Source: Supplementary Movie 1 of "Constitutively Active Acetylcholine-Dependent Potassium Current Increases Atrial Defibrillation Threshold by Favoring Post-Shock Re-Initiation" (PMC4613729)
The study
The authors grow confluent monolayers of neonatal rat atrial cardiomyocytes as a 2D model of atrial fibrillation, induce reentrant (spiral wave) activity by burst pacing, apply biphasic electric shocks of about 25-100 V, and test how the acetylcholine-dependent potassium current affects the outcome.

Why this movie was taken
It shows one culture around the delivery of a shock. Cells carry the voltage-sensitive dye di-4-ANEPPS and are optically mapped at day 9 of culture, on 15-mm coverslips. Left panel: optical signal intensity (colour bar low to high), reporting electrical activation. Right panel: the same culture as a phase map (colour bar -π to π), giving each point's position in the action potential cycle; a point surrounded by a complete cycle of phase is a phase singularity, the centre of a reentrant wave. A clock in ms is printed at lower left. The movie opens with a title card. Shock voltage, drug or vector treatment, and scale are not stated for this movie.

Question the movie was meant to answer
How do the activation pattern and the phase distribution across the culture behave before, during and after the electric shock?

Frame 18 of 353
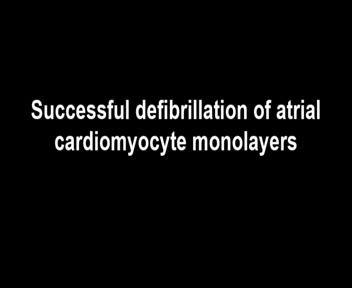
The system is a confluent sheet of neonatal rat atrial cardiomyocytes that works as one excitable medium. In cardiac muscle generally, sodium current drives each cell's upstroke, gap junctions pass depolarising current to its neighbours, and potassium currents then repolarise it through a refractory period. A normal wave therefore crosses the tissue once and dies out at the edge, because the cells behind it cannot fire again yet. Reentry begins when a wave breaks and its free end curls into cells that have already recovered, so the wave keeps re-exciting the sheet around a phase singularity. The acetylcholine-dependent potassium current is known to favour this by shortening the action potential, and so the wavelength, which lets rotors fit into a small area.

The experiment asks how a biphasic shock changes this circulation. To stop it, the shock must remove every singularity without leaving new wavebreaks that restart rotation, probably by exciting recovered cells and prolonging refractoriness in others.

The culture's state cannot be read yet: this frame is only a title card, with no di-4-ANEPPS signal or phase map. It announces successful defibrillation, but whether reentry is present, with how many rotors, and how it ends must come from the recordings.

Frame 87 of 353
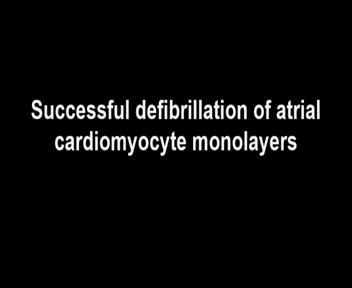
The monolayer's electrical behaviour is still unobserved: the title card stays up through this whole interval, with no di-4-ANEPPS signal, phase map or running clock. The interval therefore says nothing about whether the cardiomyocytes are in reentry, and the unchanged card should not be read as a quiescent culture, nor its duration as time in the experiment.

The first mapped frames before the shock will be the baseline. If the sheet is in reentry, activation should circle back into recovered cells, and the phase map should show at least one point where all phases of the action potential cycle meet. A focal source or a paced wave would instead spread outward without such a point. That distinction matters because a shock can only be credited with ending reentry if a singularity was present beforehand.

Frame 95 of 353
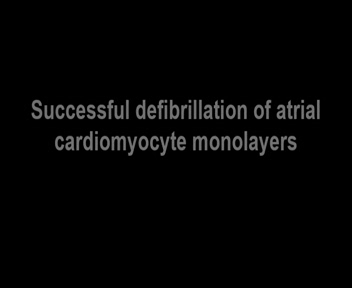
The cardiomyocyte sheet still gives no readout: the title card is merely fading out, with no di-4-ANEPPS signal, phase map or clock yet. The dimming is an editing transition, so it reports no loss of excitation, repolarisation or shock effect, and the monolayer's state before the shock remains unknown.

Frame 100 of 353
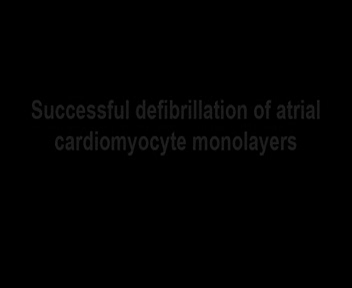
The atrial monolayer remains unobserved: the title card has faded almost to black, and neither a di-4-ANEPPS signal, a phase map nor the clock has appeared. Nothing in this interval reports membrane voltage, so the darkness cannot be read as a resting or defibrillated sheet, and whether the cardiomyocytes are in reentry before the shock is still an open question.

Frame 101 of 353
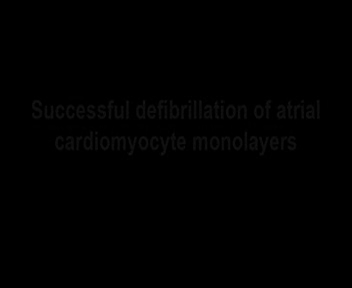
The cardiomyocyte sheet shows no biological change here, because it is still not being recorded on screen: the title card only fades one step further, and no di-4-ANEPPS signal, phase map or clock has appeared. This tells us nothing about membrane voltage, so the culture's baseline before the shock, reentrant or not, remains to be established from the first mapped frames.

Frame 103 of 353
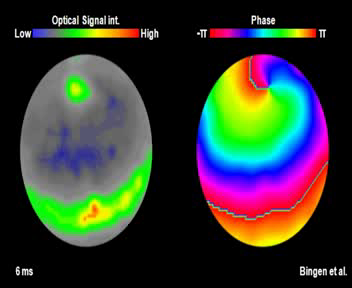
The atrial sheet is carrying a reentrant wave at 6 ms, in the first mapped frame. All phases of the action potential cycle meet at one point near one end of the culture, so there is a single visible phase singularity.

The di-4-ANEPPS signal is high in a small patch beside this core, probably the spiral's inner tip re-entering recovered cells, and in a broad arc near the opposite edge, probably the outer arm launched by the preceding turn. The patch alone could pass for a focal source, but a focus would not give a full phase cycle around one point.

Between patch and arc, cells have low signal and graded phases, fitting repolarisation behind the arc. The most recovered tissue lies next to the core, giving the tip excitable cells to invade. If phase advances along its scale, the tip circulates counterclockwise as displayed, but one instant cannot prove sustained rotation. No shock effect is visible.

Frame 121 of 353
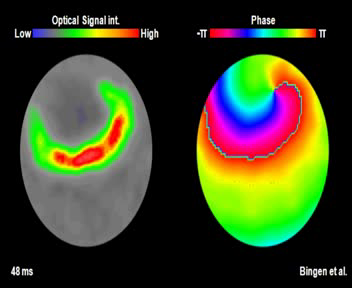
The atrial sheet is sustaining itself by rotation: between 6 and 48 ms the re-entering tip sweeps a little over half a turn counterclockwise around a singularity that barely shifts. This supports the earlier reading of direction and argues against a focus, because the small patch grows into an arc hooked around the core instead of an expanding ring. The pace implies roughly 70-80 ms per turn, though a full cycle is not yet seen.

The previous arm runs into the far edge and is gone by about 30 ms, probably for lack of unexcited cells beyond it. Its successor advances into cells late in their phase cycle, which have probably recovered. The front's middle gives a stronger signal than its end near the core, where strong curvature probably leaves few active cells driving many resting neighbours. The band's width may reflect signal filtering, so it should not be read as action potential duration. No shock effect is visible.

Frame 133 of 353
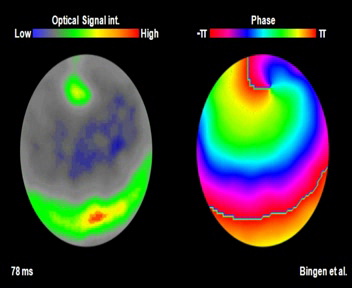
The atrial sheet now completes a full reentrant turn, so the circulation sustains itself rather than being a single curling wave. At 78 ms it has nearly returned to its 6 ms state, with a new tip beside the core and the older arm near the far edge. That supports a period near 72 ms, about 14 turns per second, around one singularity that has barely moved.

Between 54 and 66 ms the front runs out of tissue between the core and the nearby border. The outer arm then separates from the tip and travels on alone, while the tip pivots through this strip with a weak signal. By 78 ms the tip strengthens as it enters late-phase cells beyond the core, probably because more recovered cells are recruited.

The outer arm's signal weakens on its way, perhaps because sodium channels ahead are incompletely recovered, though uneven dye signal could contribute. No shock effect is visible.

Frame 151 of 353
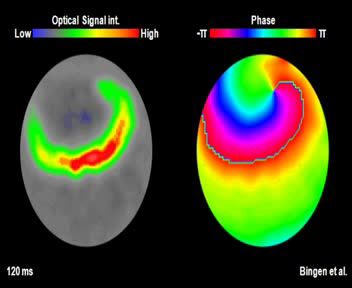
The atrial sheet is launching another turn of the same rotor, so the reentry is stable from cycle to cycle. From 78 to 120 ms the re-entering tip sweeps counterclockwise past the core, a little over half a turn, at much the same pace as the first rotation. The singularity stays nearly in place and no second one appears.

The preceding arm reaches the far edge and has almost vanished by 96 ms, leaving the new front as the only wave. The front grows from a patch into an arc spanning most of the culture, and its signal peaks around 102-114 ms. Cells ahead move into late phases before it arrives, so they have probably recovered and add their own sodium current, helping the wave expand without breaking.

By 120 ms the inner end weakens again as it curls toward the narrow strip beside the core, probably because few active cells there must drive many neighbours. No shock effect is visible.

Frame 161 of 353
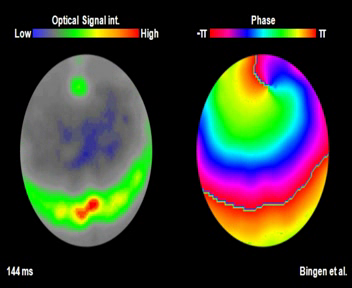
The rotor is finishing its second recorded turn by the same route as the first. Between 120 and 132 ms the front reaches the border near the core, and by 138 ms the outer arm has separated from the tip. This is not a wavebreak that seeds new rotors: the arm's phase front runs from border to border, leaving no free end, and only one singularity is visible, nearly in place.

The tip fades to a faint spot while pivoting through the narrow strip, then strengthens by 144 ms as it meets late-phase cells. Few active cells probably drive many neighbours there, making this the weakest link of the circuit, yet excitation gets through again.

The arm's signal dips by 138 ms, then partly rebounds in a small central patch. Poor sodium channel recovery alone would not easily explain that rebound, so local differences in cells or dye probably contribute. No shock effect is visible.

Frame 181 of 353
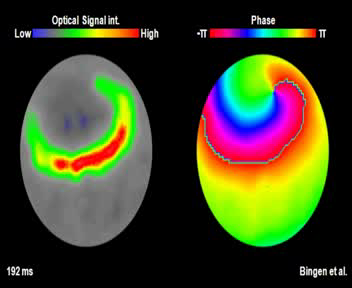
The rotor has started a third recorded turn, and the atrial sheet repeats its earlier cycle closely. The state at 192 ms matches that at 120 ms, supporting the 72 ms period, and the single singularity again stays nearly in place.

The old arm reaches the far edge and is gone by about 168 ms. Meanwhile the tip expands into a broad arc, strongest around 174-186 ms, with both ends fading by 192 ms, including the inner end curling around the core. Cells near the far edge are at earlier phases than those just ahead of the front, because the last arm left them most recently. They keep recovering while the front approaches, probably why it spreads without breaking.

If the map spans the full 15-mm coverslip, the front's middle travels at very roughly 13 cm/s, putting successive arms about 9-10 mm apart. The culture can therefore probably hold one rotor with little room to spare. No shock effect is visible.

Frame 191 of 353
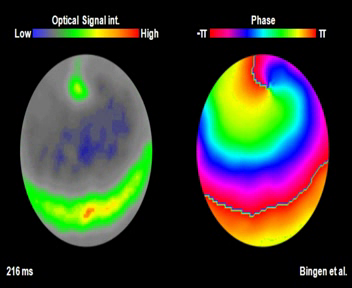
The rotor completes its third recorded turn and begins a fourth. The sheet at 216 ms resembles that at 144 ms, one 72 ms period earlier, and the single singularity has hardly moved. By 210 ms the outer arm has separated at the border, while the tip fades to a faint spot near 204 ms and strengthens again by 216 ms as it enters late-phase cells. Excitation has now survived this weak passage on every recorded turn.

The arm's middle advances at a nearly constant speed although its signal drops. This weakens the earlier idea that poor sodium channel recovery dims it, since that should also slow conduction; differences in cells, dye or signal processing are likelier. If the map spans 15 mm, this stretch conducts at about 17 cm/s, faster than my earlier 13 cm/s.

Cells behind the arm reach their lowest signal roughly half a cycle after activation, fitting repolarisation, though filtering could exaggerate the dip. No shock effect is visible.

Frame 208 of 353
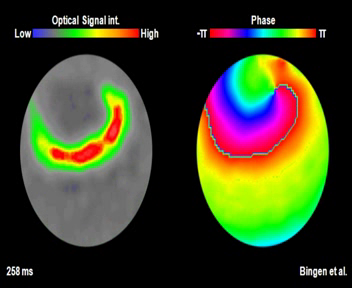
The same rotor carries its fourth recorded turn past the halfway point, still on schedule. The old arm runs out at the far edge by about 240 ms. Meanwhile the new tip broadens from a weak patch into a strong arc by 258 ms, as its inner end curls around a singularity that stays nearly in place. The front's middle covers about 12-13 cm/s if the map spans 15 mm, slower than the outer arm's 17 cm/s. That fits the known slowing of strongly curved fronts near a core, where each active cell must drive more resting neighbours.

Ahead of the front, cells leave their signal trough before they are activated, and by 258 ms almost no trough remains. The far part of the culture shows neither a deep trough nor a strong peak, which favours a smaller optical signal there, from dye or cell differences, over failing excitation. Smaller action potentials remain possible. No shock effect is visible.

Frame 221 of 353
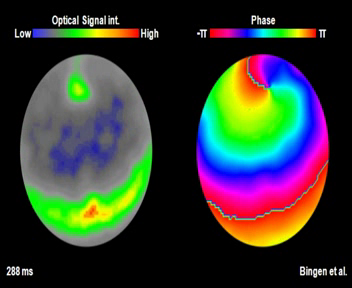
The rotor completes its fourth recorded turn and starts a fifth, because excitation again survives the narrow strip between core and border. The front reaches that border by about 270 ms, splitting outer arm from tip. The tip fades to a faint spot near 276 ms, then strengthens by 288 ms as it enters late-phase cells. The sheet again resembles its state one 72 ms period earlier, with one nearly stationary singularity. Such stability could reflect a fixed tissue feature holding the core, or simply a steady functional rotor.

The outer arm advances at about 16 cm/s if the map spans 15 mm, while its signal dips and partly rebounds without slowing. Behind it, the low-signal region spreads outward as more cells repolarise. A small spot of higher signal inside that region stays put while the wave moves on, supporting fixed differences in cells or dye as a source of signal unevenness.

At 288 ms the sheet holds cells at every phase, so a shock now would meet both excitable and refractory tissue. No shock effect is visible.

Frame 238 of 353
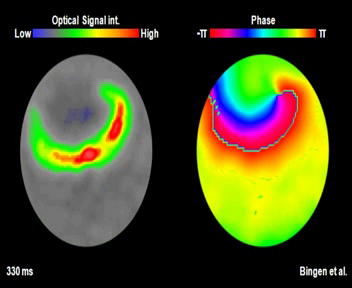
The rotor carries its fifth recorded turn past the halfway point, so reentry is intact at 330 ms. The old arm disappears at the far edge by about 312 ms, while the tip expands into a broad arc through recovered cells, strongest around 318-324 ms. Its middle covers roughly 13 cm/s if the map spans 15 mm, as on earlier turns. One singularity remains, shifting by roughly 1.5 mm while the inner end curls around it.

Far from the core, phase runs ahead of schedule between 318 and 330 ms. Cells at the very edge advance by a little over a third of a cycle, against about a quarter in the same part of earlier turns, and most tissue ahead of the front ends up at similar late phases. Some of this advance is therefore normal for the turn, and only the excess needs another cause. It may be an early shock effect, or the phase calculation reacting to a coming signal disturbance. The optical signal shows no simultaneous depolarisation there, so the excess alone does not establish that a shock has occurred.

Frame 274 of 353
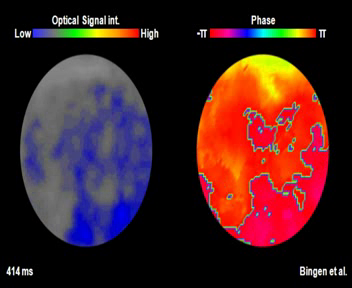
The shock has stopped the rotor. At 336 ms the arc breaks into spots and small patches of raised di-4-ANEPPS signal appear ahead of it; by 342 ms nearly the whole sheet responds, too fast for conduction from the arc. The half ahead of the front peaks first, mostly at 342 ms, and the half around the core, including tissue behind the arc, at 348 ms. Most cells had last fired 30-80 ms earlier, and action potentials during reentry in such cultures last about 39 ms [PMC4917258]. The shock therefore probably excited recovered cells on both sides of the arc, leaving the wave nothing to invade, though a shock artefact may add to the signal. The patchiness may reflect local depolarisation at tissue discontinuities.

An area of about 3 mm² beside the core, if the map spans 15 mm, stays dark at 342 ms and becomes the strongest spot at 354 ms. The rotor's inner end crossed it around 318-324 ms, so it was probably still refractory when the shock came and was then driven by neighbours. It dies out without launching a wave, presumably because surrounding cells are refractory. The narrow strip by the border, faint on every turn, now gives a clear signal, which argues against poor dye signal as the main reason for its faintness.

The phase map loses its singularity between 342 and 348 ms, and phases then converge. From 366 ms about half the sheet shows low signal, from shared repolarisation or filter undershoot. At 402 ms, one period after 330 ms, no arc returns. The jagged phase borders at 414 ms are wraparound between π and -π in quiet tissue, not new wavefronts. The excess phase advance at 330 ms now looks like the phase calculation anticipating the shock.

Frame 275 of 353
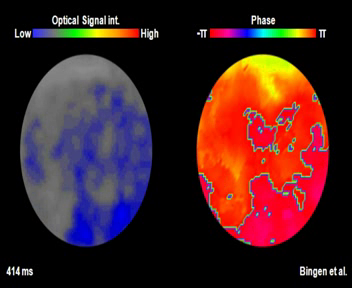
The atrial sheet shows no change because no recorded time passes: the clock stays at 414 ms, and both the di-4-ANEPPS signal and the phase map repeat the same moment. This frame therefore adds no further evidence that the quiet lasts.

The state it holds still fits a sheet without reentry. The signal is low everywhere, with no activation front, and most cells sit close to the π/-π boundary. One end of the culture lags slightly in phase but grades smoothly into its neighbours, so it forms no rotation centre. The unevenness in the low signal probably reflects residual repolarisation differences, dye or baseline drift rather than organised excitation. The sheet has now gone just over one 72 ms period since the rotor's last clear arc at 330 ms, so the old circuit has missed its return, but a later reactivation needs further recording to exclude.

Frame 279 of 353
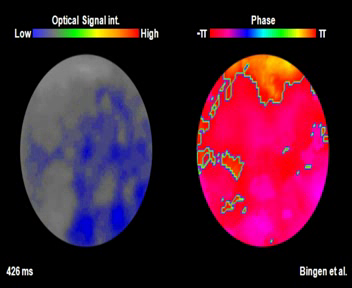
The atrial sheet stays electrically quiet from 414 to 426 ms, with no reactivation. The di-4-ANEPPS signal remains low, its patches shift only slightly, and no activation front appears. One 72 ms period after the late response near the old core at 354 ms, nothing returns there, so that excitation has not re-entered the circuit either.

Most cells cross from π to -π in phase, leaving mainly one end and a few side patches behind. This is not a wave: the two values are neighbours in the cycle, and the boundary crosses several millimetres in 6 ms, if the map spans 15 mm, far faster than the rotor's 12-17 cm/s. Separate regions also merge without any local depolarisation. The phase is therefore probably following slow residual repolarisation or baseline drift in nearly uniform tissue. No point is surrounded by a full smooth cycle, so no singularity has re-formed.

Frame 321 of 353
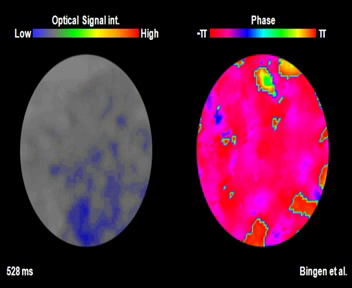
The atrial sheet stays quiescent from 426 to 528 ms, so the termination now looks lasting rather than a brief pause. Nearly 200 ms, more than two and a half rotor periods, have passed since the last arc at 330 ms, without an activation front or rotation. Cells re-fired every 72 ms during reentry, so most have probably regained excitability; they stay silent because no wave is left to excite them, not because they are still refractory.

The low-signal patches shrink gradually, mainly after 474 ms, with no advancing edge. This could be slow baseline or filter recovery, or a small drift in resting potential, but it is not conducted excitation.

Phase moves slightly forward until about 492 ms, then much of the sheet returns toward -π. Cells do not run their action potential cycle backward, which weakens my residual-repolarisation reading and favours drift and noise. The small island with mid-cycle phases near one end has no matching depolarisation, so it is probably not a new rotor.

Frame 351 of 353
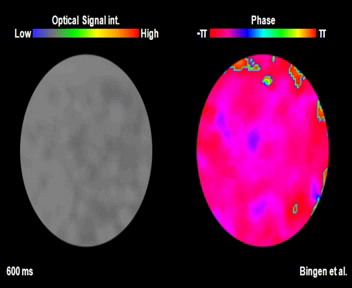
The atrial sheet stays at rest for another full rotor period, from 528 to 600 ms, so about 270 ms, or nearly four turns, have now passed since the last arc without reactivation. The cells are probably excitable again, as they re-fired every 72 ms during reentry, but no wavefront, focal discharge or delayed wavebreak appears to excite them. This fits the shock having removed the single singularity without seeding another, although one recording cannot separate how much came from exciting recovered cells and how much from prolonged refractoriness.

The remaining low-signal patches dwindle, partly return at 552 ms, then disappear by 600 ms, leaving a nearly uniform sheet. That uneven course favours baseline drift and noise over a steady change in resting potential. Most tissue stays near -π, and the mid-cycle island near one end shrinks, returns and shrinks again without depolarising or launching a wave, which supports phase noise in quiet cells rather than a new rotor.

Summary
The confluent atrial cardiomyocytes act as one excitable sheet. Active cells depolarise their neighbours, presumably through gap junctions, and recovering cells resist re-excitation for a while. From 6 to 330 ms one rotor exploited this. Its tip circled a phase singularity near one end every 72 ms, counterclockwise as displayed, and completed four turns and over half of a fifth. Each turn sent an arm to the far edge, where it ran out of tissue, while the tip slipped through a narrow strip beside the border into cells that had probably recovered. The period is within the range reported for such cultures (81 ± 11 ms) [PMC4917258].

At 336 ms the arc broke up and patches of di-4-ANEPPS signal appeared ahead of it. By 342 ms the response was nearly sheet-wide, too fast for conduction. The far half mostly peaked at 342 ms and the half around the core at 348 ms. A small area beside the core, recently crossed by the tip, was spared at first, was the strongest spot at 354 ms and died out without launching a wave. The singularity was gone by 348 ms, and the sheet stayed quiet to 600 ms. The shock probably excited recovered cells on both sides of the arc, leaving the wave nothing to invade.

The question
Before the shock (6-330 ms, frames 103-238), activation is a repeating spiral and the phase map holds one full-cycle singularity. During it (336-354 ms, between frames 238 and 274), activation becomes patchy, then nearly sheet-wide, and the singularity disappears between 342 and 348 ms. Afterwards (360-600 ms, to frame 351), the response fades and no front returns for almost four rotor periods after the last arc. Most cells share similar phases, and the remaining islands are probably noise.

The movie answers the descriptive question clearly for this culture. It only partly explains the mechanism: shock artefact may add to the signal, phase is unreliable around the shock and in quiet tissue, and neither voltage nor the potassium current's role is shown.

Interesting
1. The tip's signal fades on every turn as it pivots between core and border, yet excitation survives. This strip may be the circuit's weakest link, with few active cells driving many neighbours. The same strip gives a clear signal during the shock, which argues against poor dye signal there, although shock artefact could contribute. Confidence is moderate. Test: pace through the strip for comparison, or block it locally by optogenetics or a cut.

2. The singularity shifts by only about 1-1.5 mm within each turn and returns to nearly the same place. A fixed feature could anchor it, or it may be a steady functional rotor with a small core. Confidence is high for the stability, low for the cause. Test: re-induce reentry in the same culture, see whether the core returns, then stain for connexins, fibroblasts and gaps.

3. The area beside the core responds 6-12 ms after the far half, then fails to propagate. The tip had crossed it around 318-324 ms, so refractoriness is the likeliest reason, though shock hyperpolarisation is not excluded. In the same paper's failed recording labelled incomplete removal (Supplementary Movie 2), an area beside the core is also spared, but there a singularity persists and rotation resumes. The fate of such spared tissue may therefore decide the outcome. Confidence is moderate for refractoriness, low to moderate for its importance. Test: vary shock timing, polarity and the potassium current under faster mapping.

